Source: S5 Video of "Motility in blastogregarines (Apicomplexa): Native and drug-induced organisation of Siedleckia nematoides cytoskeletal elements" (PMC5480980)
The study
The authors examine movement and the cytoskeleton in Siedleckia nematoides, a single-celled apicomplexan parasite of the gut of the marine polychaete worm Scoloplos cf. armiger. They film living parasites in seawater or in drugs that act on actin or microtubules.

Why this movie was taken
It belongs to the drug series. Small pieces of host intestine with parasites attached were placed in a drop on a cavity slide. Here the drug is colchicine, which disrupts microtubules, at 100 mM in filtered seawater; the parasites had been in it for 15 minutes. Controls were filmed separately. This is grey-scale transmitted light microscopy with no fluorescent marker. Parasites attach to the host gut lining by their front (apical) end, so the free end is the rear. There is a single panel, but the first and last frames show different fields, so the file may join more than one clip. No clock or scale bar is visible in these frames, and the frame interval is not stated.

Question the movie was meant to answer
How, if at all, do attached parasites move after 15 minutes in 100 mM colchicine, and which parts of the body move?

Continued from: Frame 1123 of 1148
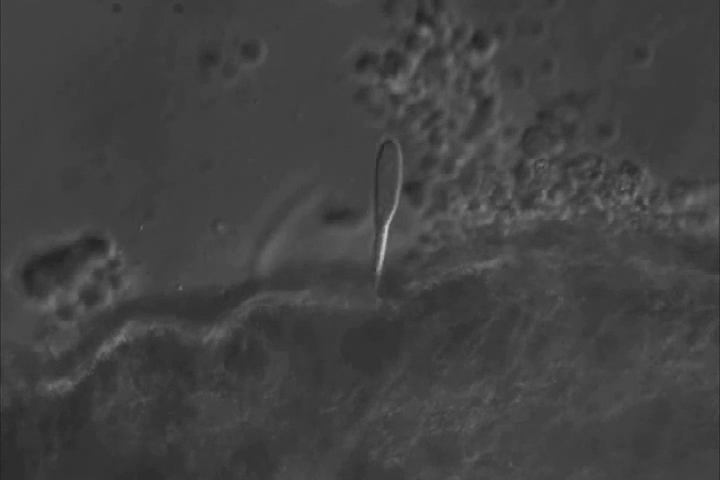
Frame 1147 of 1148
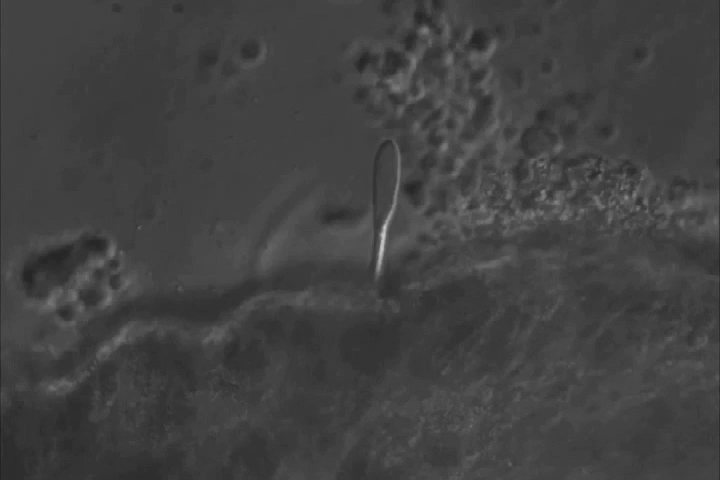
Neither parasite bends through the end of the recording. The upright cell keeps its rounded rear, one-sided shoulder and slight lean, and the arched neighbour holds its curve. The lowest part of the upright cell's front fades where it meets the gut, but nearby debris and the gut surface change sharpness too, so refocusing explains this better than the cell sinking into or withdrawing from its host.

Taken together, the movie shows that colchicine did not abolish movement in every attached parasite. The first cell swung repeatedly, hinging in its front half, and the distant blurred cell swayed widely and rhythmically, whereas the upright cell made only one faint sway of about a degree and otherwise rode on slowly creeping host tissue. Such unequal activity could reflect uneven drug effects, cell condition or different frame rates. In the authors' seawater control, attached cells curl into loops and S-shaped bends along the whole body, which no cell in focus does here, so colchicine probably narrows the repertoire. The preserved shape probably comes from the pellicle. Persisting microtubules, actin or both could drive the surviving bends, but without labels this movie cannot say which.

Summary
*Siedleckia* holds the worm's gut lining with its narrow apical end, while the rest of the single cell stands free as a tapered, flexible rod. In colchicine, the first parasite kept swinging. Its rear was low near frames 15, 220, 404 and 623 and high near 59, 267, 347 and 585. The thick rear turned through about 18–25° in most swings and about 35° in the largest (347 to 404). It bent mainly in the front half, in both directions, with pauses and no travelling wave. A distant blurred neighbour swayed widely, by roughly 40° as far as the blur allows, leaning away near 40, 190, 335 and 515, about every 150 frames. The curved neighbour only drifted slowly by a few degrees.

The recording breaks between 646 and 647. Afterwards an upright parasite, standing where the distant cell stood and possibly the same one, made no stroke, only a sway of about a degree (741 to 760, returning by about 820). Its arched neighbour kept its curve. The host surface crept slowly and carried both cells. All the parasites stayed attached, elongated and unswollen. The pellicle probably maintains this shape. Actin, surviving microtubules or both could power the bending, but the movie shows neither.

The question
Mostly answered for which parts move. After 15 minutes in 100 mM colchicine, two attached parasites still move clearly (frames 1–646). In the first, the anchored tip stays in place, the front half flexes, and the thick rear is carried along as a nearly straight piece. The distant one tilts as a whole to and fro, though blur hides where it bends. The upright parasite (frames 647–1147) is almost still. The movie therefore rules out complete paralysis of every parasite. In the authors' seawater control (S1), attached cells curl into loops and S-shaped bends within a few seconds of the on-screen clock. No cell in focus does this here, so bending looks reduced to a simple rocking. How much slower it is cannot be said, because this movie has no clock and few cells are in focus.

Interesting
1. The first parasite bends mainly in its front half, and both ways (217, 577, 623), whereas control cells bend along the whole body. Colchicine may have cost the rear its ability to bend, or this cell may simply differ. I am fairly sure of the location but unsure of the cause. Curvature tracking of the same cells before and after drug, with tubulin and actin staining, would test it.

2. The neighbours keep separate rhythms: the distant cell leans away about every 150 frames, while the first cell peaks at uneven intervals of about 60 to 130 frames. Each cell probably controls its own bending. I am confident of the timing, less so of the cause. Filming several cells in focus with a known frame interval would help.

3. The upright cell may be the distant swinger, now nearly still. That could mean the drug stopped it between clips, a long rest, or a different cell. Confidence is low, because the order and interval of the clips are unknown. One continuous recording through drug and washout, with a viability dye, would test it.

4. The gut surface creeps by a few pixels from about 700 onward while debris stays almost fixed, and the attached cells ride with it. Tissue settling, relaxation or weak muscle shortening could each do this. I am fairly confident of the creep, though slow focus drift could add to it. Gut fragments without parasites, filmed at fixed focus, would test it.

